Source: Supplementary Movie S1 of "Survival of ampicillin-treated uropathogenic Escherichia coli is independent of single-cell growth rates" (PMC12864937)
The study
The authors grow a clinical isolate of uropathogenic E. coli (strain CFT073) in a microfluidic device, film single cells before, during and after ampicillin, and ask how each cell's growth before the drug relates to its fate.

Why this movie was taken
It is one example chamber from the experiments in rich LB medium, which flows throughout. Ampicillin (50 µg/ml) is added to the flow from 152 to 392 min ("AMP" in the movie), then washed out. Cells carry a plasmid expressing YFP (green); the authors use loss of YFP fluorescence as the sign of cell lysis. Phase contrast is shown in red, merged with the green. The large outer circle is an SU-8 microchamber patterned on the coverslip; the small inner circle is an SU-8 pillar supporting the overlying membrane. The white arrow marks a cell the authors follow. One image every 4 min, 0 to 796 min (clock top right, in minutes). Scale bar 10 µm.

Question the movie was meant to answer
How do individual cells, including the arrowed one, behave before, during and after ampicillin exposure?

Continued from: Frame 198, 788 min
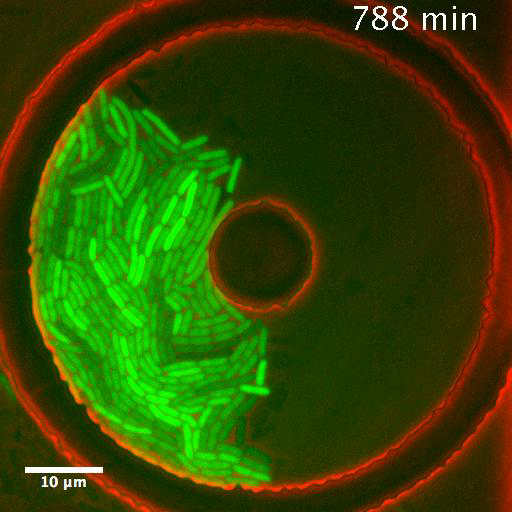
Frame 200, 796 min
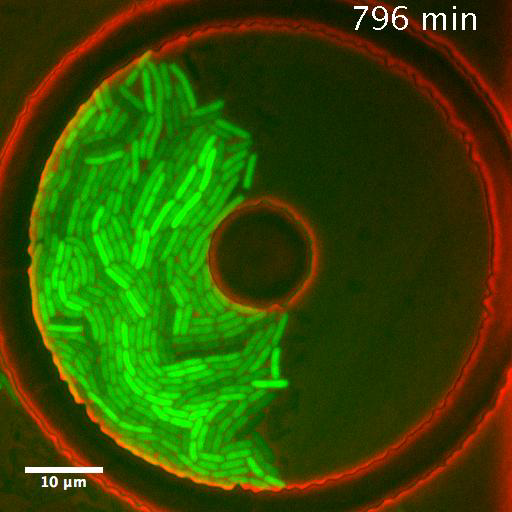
The survivor's progeny end the movie still multiplying, now very roughly 280 to 310 rods. A bright interior rod lengthens from about 4.6 to 5.5 µm, close to the 20% expected in eight minutes at the pre-drug rate, but the colony's area gains only about 15%, so growth is uneven and on average slower than before ampicillin. Growth drives the front another 8 to 9 µm along the wall and pushes a rod-shaped ghost ahead. It also turns a wall-side rod nearly perpendicular to the wall, probably because neighbouring files compress it unevenly.

The long edge rod pivots but remains about 6 µm, while adjacent edge rods gain roughly 15 to 20%, so position alone does not explain its slow growth. The free tip piece also stays near 4.5 µm, perhaps through inherited damage. No cell visibly lyses.

The arrowed lineage thus grew before ampicillin, arrested under it and recovered after a long lag. This fits persistence without pre-existing dormancy, although the progeny's drug sensitivity was not tested here and one survivor cannot establish a general rule.

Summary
*E. coli* must keep inserting and crosslinking peptidoglycan to grow against turgor. Ampicillin disables the penicillin-binding proteins that do this, so wall cutting probably outruns repair. Two founders grew with a doubling time of about 28 minutes, giving roughly 60 to 70 cells by 156 min, just after ampicillin arrived at 152 min. Lysis began between 160 and 164 min. Intact cells fell to about 17 by 188 min and 4 by 256 min, then more slowly to one rod, the arrowed cell, by 348 min. Some dying cells blebbed or swelled into spheres, which eventually lost their YFP.

The arrowed cell lengthened at its normal pace for about the first 12 minutes of treatment, then stopped at about 4.6 µm, just as neighbours began to burst. It was still only about 5 µm long at 492 min, 100 minutes after washout. Clear growth followed from about 500 min, with two daughters by 552 min. One branch divided normally, while the other formed a filament of roughly 50 µm that divided from about 700 min. The lineage reached very roughly 280 to 310 cells by 796 min. Their number doubled about every 30 minutes, but colony area only every 37 minutes or so, so growth had not fully returned to its pre-drug rate.

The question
The movie answers clearly for individual fates. Before the drug, all visible lineages grew, and the arrowed cell's division and elongation (140 to 156 min) rule out pre-existing dormancy in this survivor. During exposure, its relatives lysed at different times (160 to 348 min) while it kept its YFP and rod shape. Afterwards it lagged, then regrew (500 to 592 min) and refilled much of the chamber (796 min). Growth arrest in response to ampicillin by cells that were growing beforehand has also been seen in a laboratory *E. coli* strain (PMC12074638).

It answers only partly how prior growth relates to fate. One survivor cannot give a frequency or correlation, and each cell's growth rate was not measured. Persistence is likely. This survivor's progeny were not rechallenged, but in the study's companion Movie S5 the regrown progeny of another growing survivor lose their YFP within about 45 minutes of a second ampicillin exposure, which argues against heritable resistance as the usual explanation.

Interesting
1. The survivor's daughters recovered differently: one branch divided while its sister filamented until about 700 min. I am confident of the difference, but not the cause. Unequal SOS/SulA activity or lingering PBP3 inhibition could explain it. SOS and FtsZ reporters, a *sulA* deletion and labelled-penicillin binding to PBP3 would help separate these.

2. Some rods stopped elongating yet lysed late, between 252 and 348 min, so arrest alone did not protect them. I am fairly confident, within the limits of length measurement. Residual wall turnover or hydrolase activity may distinguish survivors. Fluorescent D-amino acid pulses and hydrolase mutants could test this.

3. The filament's free tip piece barely lengthened after 724 min despite open medium, while the colony grew. I am fairly confident: it can be followed from frame to frame, although probable tilt blurs its length after 776 min. It may have inherited damage or an incomplete chromosome. Nucleoid and protein-aggregate markers, with longer tracking, could test this.

